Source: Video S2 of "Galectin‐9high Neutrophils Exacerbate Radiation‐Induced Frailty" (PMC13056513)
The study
The authors give mice a single 60 Gy X-ray dose to the back skin, with the rest of the body shielded, and study blood neutrophils, including a population with high galectin-9 (GAL-9 high), and how these neutrophils interact with bone marrow and other organs.

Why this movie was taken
It is one of three live-imaging movies of an efferocytosis (uptake of cells by macrophages) assay. Sorted mouse bone marrow macrophages and sorted blood neutrophils were mixed in a dish. Neutrophils were labelled with the green membrane dye DiO before mixing; macrophages were not described as labelled. The grey image appears to be transmitted light. By its caption and the order in the text, this movie most likely pairs GAL-9 high neutrophils taken 80 days after radiation with macrophages from unirradiated (sham) mice, but the file does not state the pairing. Single panel, 21 frames. Co-culture was on a confocal live-cell workstation for 72 h; the frame interval and scale are not given.

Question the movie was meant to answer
What happens to the green-labelled neutrophils over time when they are cultured with bone marrow macrophages?

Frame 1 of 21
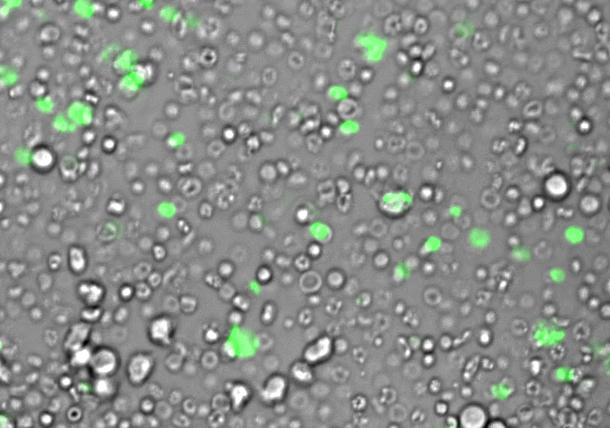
Bone marrow macrophages clear ageing neutrophils by efferocytosis. Blood neutrophils are short-lived; as they senesce or begin apoptosis they usually expose phosphatidylserine and lose "don't eat me" signals such as CD47, and macrophages then bind, engulf and digest them in phagolysosomes. The assay asks whether these neutrophils, probably GAL-9 high cells from irradiated mice, are cleared this way or persist beside the macrophages. DiO sits in neutrophil membranes and reports where that membrane goes, not whether the cell is alive; it can survive inside a macrophage after the neutrophil dies.

At the start, the neutrophils look mostly uneaten. Many DiO-labelled cells are compact, rounded and separate, while others sit in clumps, which could be neutrophils adhering to each other or to unlabelled partners. The large, refractile, unlabelled cells are probably macrophages, still rounded rather than spread. The many smaller unlabelled bodies, some disc- or rod-like, may include red cells, other leukocytes and debris. A few contacts already exist: one labelled cell abuts a large round cell, and DiO overlies part of a large granular cell near the middle of the field. That could be early uptake, attachment or simple overlap in depth, so engulfment is not yet established.

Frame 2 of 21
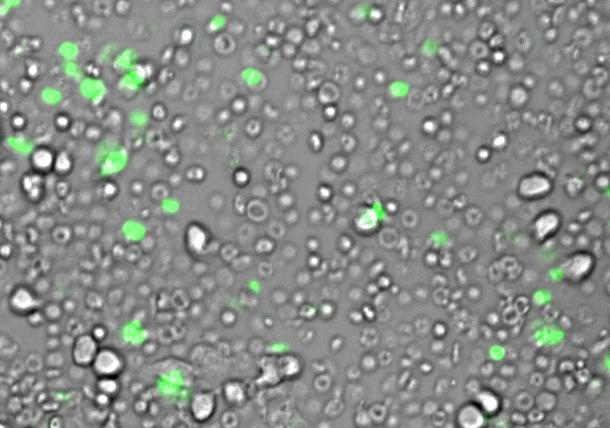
The co-culture is sorting into adherent and mobile cells, with no clear wave of clearance. The DiO-labelled group bound to a refractile partner near the upper left and the clump toward the lower right hold their places, so they are probably anchored by adhesion. Most single neutrophils have changed position or neighbours; crawling and passive drift could both contribute, and the sparse sampling prevents confident tracking.

Some neutrophils look less round: the labelled cell beside the large round cell is now elongated, and another nearby has a tapered end with fainter DiO around it. That fits polarisation or contact with a partner, but overlapping cells would look similar. A broad, flat, granular cell now lies in the lower part of the field, probably a macrophage spreading, with a DiO clump over its edge, a plausible site of capture. At mid-field, DiO now sits mostly beside a refractile cell; if this is the earlier granular cell, that favours attachment over completed uptake. Many neutrophils remain compact and strongly labelled.

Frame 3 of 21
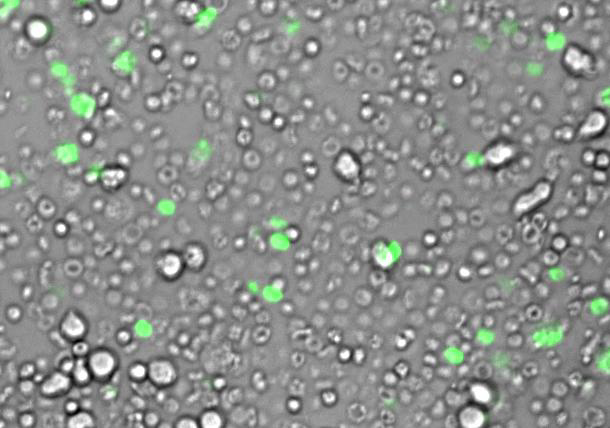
Neutrophils and macrophages are still meeting mainly by surface contact, and most pairings look unstable. The mid-field refractile cell, if it is the same one slightly displaced, still carries its DiO-labelled partner on one side. That fits firm tethering without completed engulfment, since an ingested neutrophil should come to lie within the macrophage outline. Other labelled cells now abut granular refractile cells, including a small, weakly labelled patch wedged between two bodies on the left, which could be a membrane fragment or part of a neutrophil out of focus.

The upper-left group has broken up: its refractile partner and one labelled cell are gone, leaving a single angular labelled body exactly where it was. So the labelled body itself is probably stuck to the dish, and my earlier idea that the pair was held together by adhesion is weakened. The lower-right clump and a nearby chain of labelled cells persist, so some neutrophils probably adhere to one another. Large unlabelled cells have also been rearranged, favouring drift of loosely attached cells alongside any crawling. The flat granular cell and its DiO clump are no longer evident where they were, weakening my earlier reading of macrophage spreading and capture there. Many neutrophils stay compact and bright, with no clear sign of digestion.

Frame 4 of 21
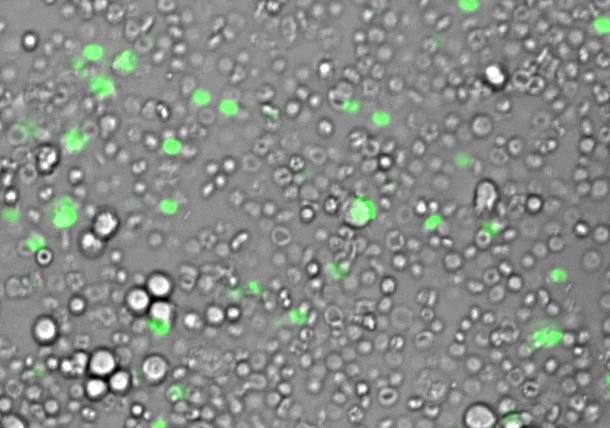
One macrophage–neutrophil pair may be moving from tethering toward uptake, while most neutrophils remain outside. If the mid-field pair is the same one, shifted slightly, DiO that capped one side of the refractile partner now covers much of its outline and is still densest along one edge. A macrophage drawing its phagocytic cup around a bound neutrophil could produce this. So could the pair rolling so that the neutrophil lies above its partner, or membrane passing between the cells, so internalisation remains unproven.

On the left, a DiO-labelled body is clearly broader than the compact single neutrophils and uneven in texture; it could be a macrophage carrying labelled membrane or a tight neutrophil cluster. Other contacts look short-lived: the granular cells nearby no longer show the small DiO patch, while a labelled cell now abuts a round refractile cell toward the lower left. The lower-right clump persists, and many single neutrophils stay compact and strongly labelled, so there is still no general clearance.

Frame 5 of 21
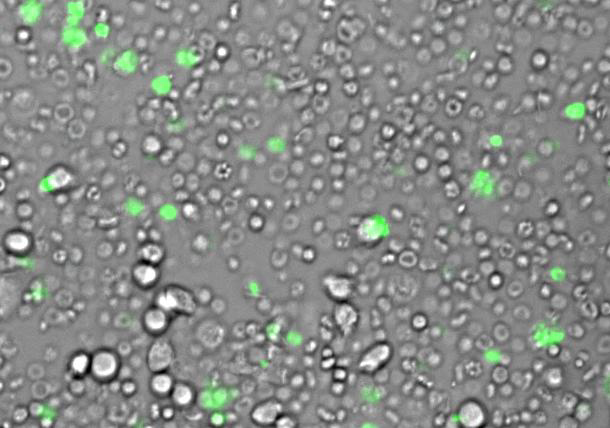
The mid-field pair now looks tethered rather than engulfed. DiO has returned to a dense cap on one side of the refractile cell, leaving most of its outline unlabelled. This weakens my frame 4 suggestion of a closing phagocytic cup, because the pair rolling, or the neutrophil lying over its partner, explains the reversal better. Their bond nevertheless appears durable.

A similar contact is visible on the left, where a DiO-labelled neutrophil caps one end of an elongated refractile cell, probably a macrophage. Recognition and adhesion receptors could hold such a contact before any actin-driven engulfment. Several large unlabelled cells are now oval or pear-shaped, including a group below mid-field, which may reflect macrophages polarising, though newly arrived cells or tilt could look the same.

The broad labelled body on the left is no longer identifiable in its old place, so its fate is unknown. The lower-right clump persists, and many neutrophils remain compact and strongly labelled, with no sign of general clearance.

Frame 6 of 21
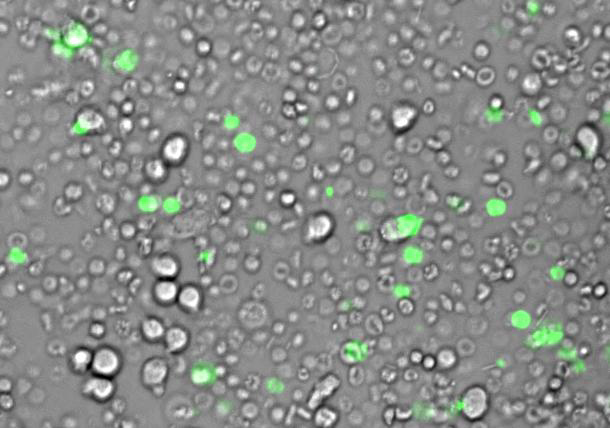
Neutrophil–macrophage contacts are becoming more intimate in a few places, though general clearance is still not visible. The mid-field partner, probably a macrophage, now looks elongated, and the DiO-labelled neutrophil covers nearly half of it with a broad, angular edge. The neutrophil may be flattening against it as adhesion spreads, but the other end remains unlabelled, so this still fits tethering or overlap better than completed engulfment.

The strongest uptake candidate is a rounded cell below mid-field, where DiO forms separate patches within or over its outline. Ingested neutrophil membrane in phagosomes could look like this, as could fragments stuck to its surface; its earlier history is unclear. At upper left, labelled cells now border a bright round cell like a rosette, again suggesting adhesion.

The capped pair on the left may have moved intact toward the upper left, which would indicate a firm bond. The lower-right clump stays anchored, and many single neutrophils remain compact and strongly labelled.

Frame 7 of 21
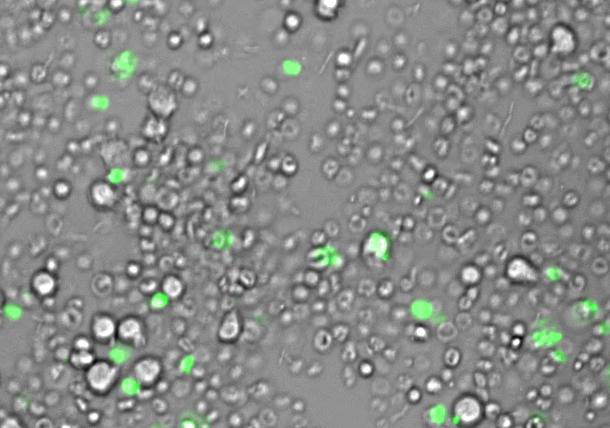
Neutrophils are gaining new contacts with probable macrophages, but these still look like surface encounters. At lower left, compact DiO-labelled cells now lie between or against large refractile cells that had few labelled neighbours before. Random collision, drift or attraction could bring them together; the wholesale reshuffling of unlabelled cells, with open lanes between them, favours substantial passive movement. Several thin rods, about as long as or longer than a small disc-like cell is wide, now show in those lanes; they could be bacteria, which would act on both phagocytes and neutrophils, or fibres and debris.

The mid-field partner, if it is the same cell, has rounded up again, and DiO now runs along its top and one flank. The neutrophil may be spread over it or partly enclosed, but this pair's repeated changes argue against steady progress toward engulfment. A patchy DiO-labelled cell now lies beside it; it may be the earlier uptake candidate, but I cannot link them confidently.

The upper-left rosette is no longer in place, so its central cell was less firmly anchored than I suggested, whereas the neighbouring labelled body and the lower-right clump persist. Many neutrophils remain compact and strongly labelled, so general clearance is still not evident.

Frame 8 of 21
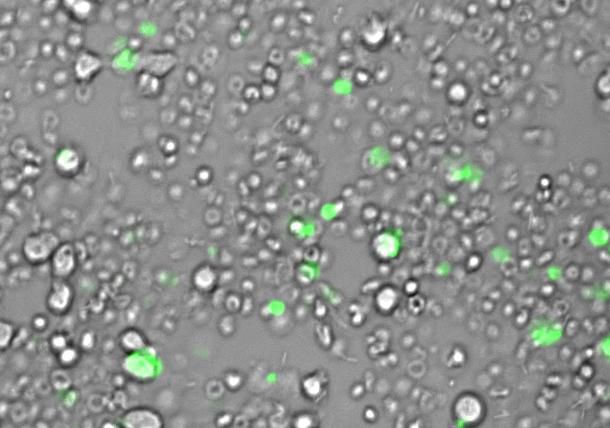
At least one probable macrophage may now have taken up neutrophil material. At lower left, where compact DiO-labelled neutrophils were wedged between large refractile cells, DiO now covers nearly the whole outline of a macrophage-sized cell, densest along one edge, and the separate neutrophils beside it are gone. Engulfment of one or more of them would fit, with their membrane held in phagosomes. However, neighbouring cells were reshuffled too, so this cell may have drifted in already labelled, and neutrophils lying over it or membrane transfer could look similar.

At upper left, angular granular cells now flank the anchored labelled body; they are probably macrophages spreading or polarising around an adherent target. The mid-field partner, if it is the same cell, is round with DiO back along one flank, which again favours durable tethering over uptake. The lower-right clump persists, and several single neutrophils remain compact and strongly labelled, so any clearance is local.

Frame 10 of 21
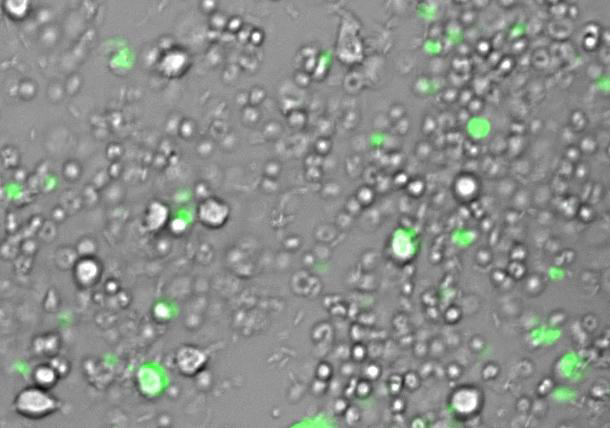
Two probable macrophages now hold DiO-labelled neutrophil membrane persistently, while the cells around them keep changing. The lower-left labelled cell stays in place, with DiO around its whole edge and a paler, brighter-grained centre. This strengthens the case for stable retention, but a rim could mean neutrophil membrane transferred to the macrophage surface, or wrapped neutrophils, as readily as phagosomes inside.

On the mid-field partner, DiO has spread from one flank in uneven patches over most of the outline, densest along the top and side. That reopens the possibility of uptake, though this pair has reversed before and rolling could still explain it.

The granular cells flanking the upper-left labelled body are gone, so my frame 8 suggestion of macrophages spreading around it looks wrong; they were probably passing neighbours. The lower-right clump persists, and compact, bright single neutrophils remain, so clearance is at most local.

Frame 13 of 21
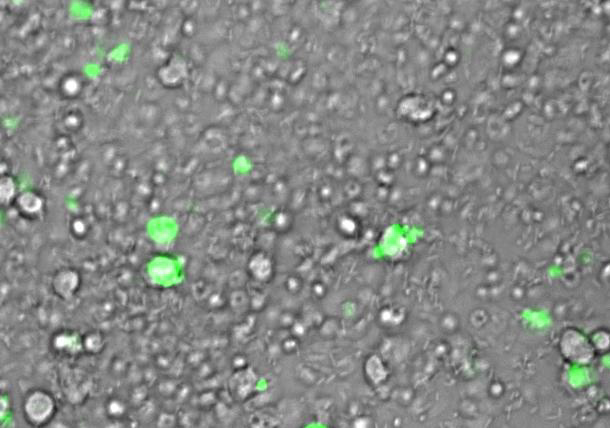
Neutrophil membrane is now concentrated in a few large cells, which makes local uptake by macrophages more likely: three bodies hold nearly half of all labelled area. The lower-left carrier, if it is the same cell throughout, went from a rounded cell with a DiO rim to a patchy label, then stretched into a spindle and rounded up again higher in the field. Such shape change with the label still aboard fits a live macrophage retaining neutrophil material, though a surface coat remains possible. A second large labelled cell now lies beside it; it could have arrived there, and division is only a guess.

The mid-field partner has gone from a one-sided cap to DiO over most of its outline, and now has labelled knobs at both ends. These could be newly bound neutrophils or fragments, or its own protrusions, so capture may be continuing.

At lower right, a large granular cell came to lie between the persistent clump and a second labelled body, touching both in frame 12. It still touches the second body, but the clump has moved about one neutrophil width off the site it held from the start; the granular cell may have dislodged it, and neither target was visibly engulfed. Some compact neutrophils remain. The thin rods have multiplied and now fill lanes that were clear one frame ago, which fits growing bacteria better than debris.

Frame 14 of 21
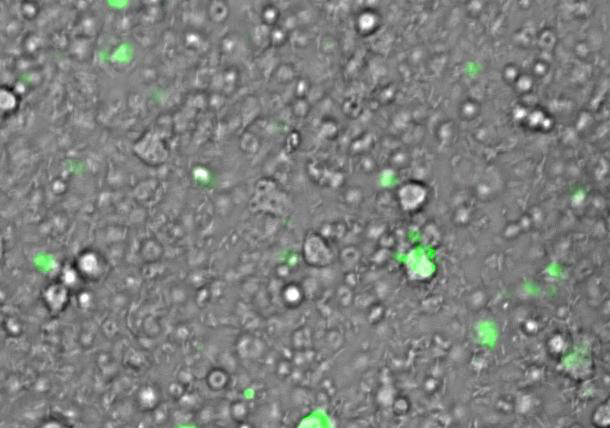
The mid-field carrier, probably a macrophage, keeps its neutrophil membrane and may still be gathering more. It has shifted only slightly, DiO fills most of its body, and small labelled knobs now crowd its upper side, with another just above. Because they have moved from both ends to one side, they look more like attached neutrophil fragments or blebs than fixed protrusions, though the cell may simply have rolled. Another large, strongly labelled cell, partly in view at the lower margin since frame 9, is now more exposed.

At lower right, the long-lived clump has left its site altogether. A rounder labelled body about three neutrophil widths away could be it, so its adhesion was lasting but not permanent. The compact labelled body that touched a large granular cell is also gone, and a broad granular cell nearby carries fainter, patchy DiO. A macrophage that had engulfed the neutrophil and begun dispersing its membrane among phagosomes would look like this, but so would a different or defocused cell, and the engulfment was not captured.

Both large lower-left carriers have left their places, so I cannot say whether they kept their label; this weakens my reading of anchored, stable carriers there. A few compact neutrophils still persist, so clearance remains incomplete.

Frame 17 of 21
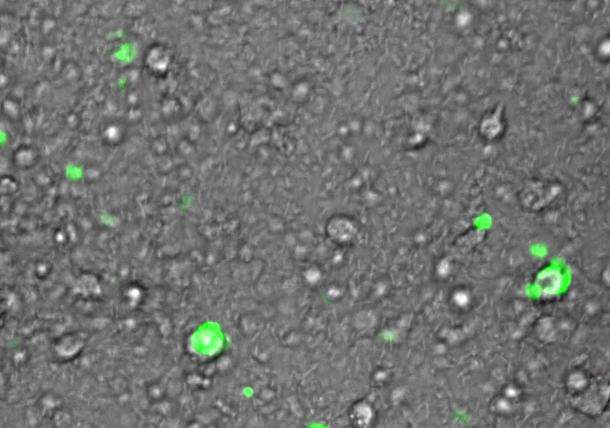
Neutrophil membrane stays concentrated in a few large carriers, probably macrophages, and within the mid-field one it is being redistributed. Two carriers now hold more than half of the labelled area in view. If the first is the mid-field cell, it has travelled well to one side, mostly in the last step, while its crowded DiO knobs gave way to peripheral patches and then a thick ring around an unlabelled core. Neutrophil membrane in phagosomes pushed around a nucleus or vacuole would look like this, but so would a surface coat or wrapped neutrophils. A knob remains attached and a separate labelled body lies close by, so binding may be continuing.

The second is round, with a DiO rim and bright centre; a similar cell was farther up the left side in frame 16 and may be the same one, or one of the carriers lost earlier. The labelled cell at the lower margin now shows only an edge, and another seen at the margin in frame 15 is gone, so carriers are moving in and out of view. The patchy granular cell at lower right is gone, so its suspected digestion cannot be followed. The upper-left labelled body and a small one near the lower edge hold their places, evidently adherent and uncleared. Fine rod-like material now fills the background; if bacterial, it could itself stimulate phagocytes.

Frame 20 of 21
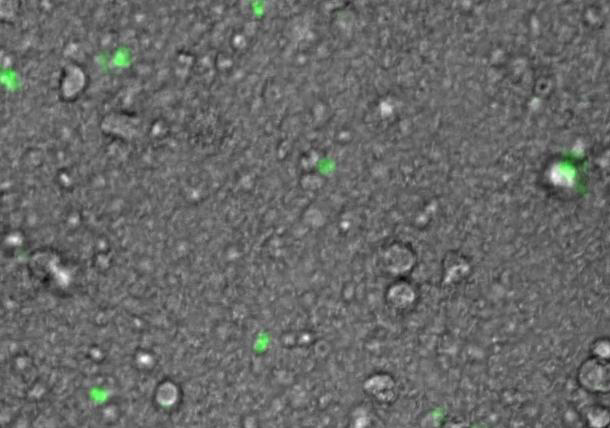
The two large carriers, probably macrophages holding neutrophil membrane, appear to have left the view rather than digested their cargo. Both were still strongly labelled when last seen in frame 18, one at the lower-left margin and the other partly beyond the right margin. They departed in opposite directions, so uniform drift cannot explain it; crawling or swirling of loosely attached cells could. Labelled area fell to about a tenth of its starting value in frame 19, once they were gone, and has since more than doubled as other labelled bodies came into view. The fall in DiO therefore does not measure clearance.

What remains is a handful of irregular labelled bodies, several of them still about the size of a single neutrophil or larger, plus faint specks, while most large granular cells carry no visible DiO. Uptake, if it occurred, was limited to a few cells. A bright, defocused cell has appeared near the right margin with DiO along one side; it could be the returning carrier or another cell with attached neutrophil material.

The upper-left body persists with its label undimmed, changing from angular to more lobed, consistent with an adherent, uncleared remnant. Because it has not faded, bleaching does not explain the loss elsewhere. The small lower-edge body has gone, so its adhesion was only temporary.

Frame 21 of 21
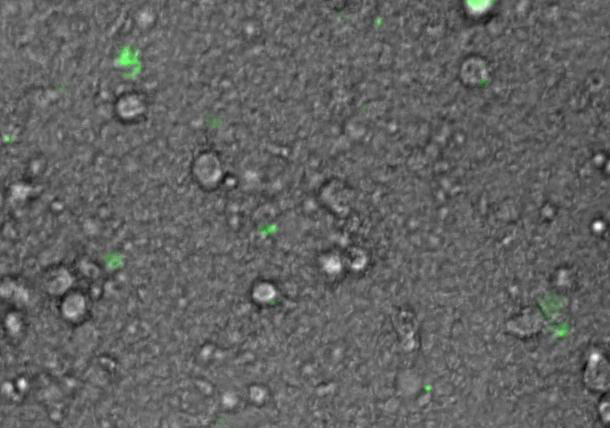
The neutrophils end the movie as a few scattered membrane remnants, with limited evidence that macrophages have cleared them. Labelled area is about an eighth of the starting value, and the anchored upper-left body alone holds some two fifths of it. Apart from that body and a cell at the upper margin, DiO sits in small specks or dim, ragged patches instead of the compact bodies seen early on. Neutrophil death and fragmentation would explain this, as would partial digestion or labelled cells leaving the view, though some dim patches may simply be out of focus. Two round granular cells, probably macrophages, each carry only a tiny labelled spot at the edge, which fits a bound fragment or a small phagosome better than a whole ingested neutrophil. Toward the lower right, an angular granular cell touches patchy DiO lying mainly outside its outline.

The upper-left body persists, now more irregular with a hooked extension, so it remains uncleared. A strongly labelled cell has appeared at the upper margin; it could be a returning carrier, reinforcing that cells leaving the view contribute to the DiO loss. Overall, attachment is clear, but complete engulfment and digestion were never followed in one cell.

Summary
Macrophages clear dying neutrophils by recognising surface changes, binding, engulfing and digesting them. Here only neutrophil membrane is labelled, so DiO shows where it goes, not whether the cell is alive. The frame interval is unknown; if the 21 frames evenly span 72 h, each step is about 3.6 h.

In frames 1–7, most neutrophils were compact and separate or clumped, and contacts with probable macrophages looked like tethering; the mid-field pair repeatedly gained and lost apparent DiO coverage. From frame 8, DiO covered much of a macrophage-sized cell at lower left. By frame 13 three large bodies, including a mid-field one with labelled knobs, held nearly half the labelled area, and in frame 17 two carriers, one with a thick DiO ring, held more than half. This suggests local uptake, although surface attachment or membrane transfer remains possible. The lower-right clump held its site until about frame 12 and was gone by frame 14. By frame 19 the carriers had apparently left the view, and by frame 21 labelled area was about an eighth of the start, in one anchored body, a cell at the margin and small or ragged remnants.

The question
Partly answered. Labelled neutrophils bind probable macrophages, and compact labelled bodies become fewer, giving way largely to fragments (compare frames 1, 4 and 21). A few large cells acquire or carry extensive DiO (frames 8, 10, 13, 14 and 17), making limited efferocytosis plausible. Complete engulfment and digestion were never followed in one cell. Reshuffling between frames, cells leaving the view, focus changes and neutrophil death could all reduce DiO without uptake; bleaching is unlikely, because the upper-left body kept its brightness through frame 21. Among the companion movies, labelled area also falls in Video S1 but is maintained or rises in Video S3, so loss is not inevitable in this assay. Because the pairing of each file is not stated, this comparison cannot show whether GAL-9 high neutrophils resist or favour clearance; that needs confirmed pairings and counts.

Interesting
First, several thin rods are visible by frame 7, multiply, and fill much of the background from frame 13. Growing bacteria fit best, with debris as the alternative; my confidence is moderate to high. Rods also appear late in Video S1, and similar fine material in Video S3, where DiO nevertheless persists, so they cannot by themselves explain its loss. Bacteria could still alter uptake: in other work, the response of bone marrow-derived macrophages to one bacterium enhanced removal of apoptotic cells [PMC7841155]. Gram staining, 16S PCR and culture of the medium would test it.

Second, the small unlabelled bodies also decline, so loss is not confined to DiO-labelled neutrophils. They fall by roughly a quarter between frames 5 and 12, before the rods fill the background; later counts are unreliable. Red-cell lysis, general death, uptake, drift or defocus could contribute. Lineage and viability dyes, z-stacks and a neutrophil-only culture would separate these.

Third, DiO collects on few large cells while most probable macrophages carry little or none; in Video S3 more large bodies are labelled, so the assay can show wider labelling. A specialised phagocytic subset could explain the pattern here, as could chance contact or membrane transfer by trogocytosis (nibbling); DiO is known to pass between co-cultured cells within a day [PMC4175751]. My confidence in a subset is low. Macrophage labelling, a pH-sensitive neutrophil dye, cytochalasin D and sorting DiO-positive macrophages for receptors such as MerTK would test it.

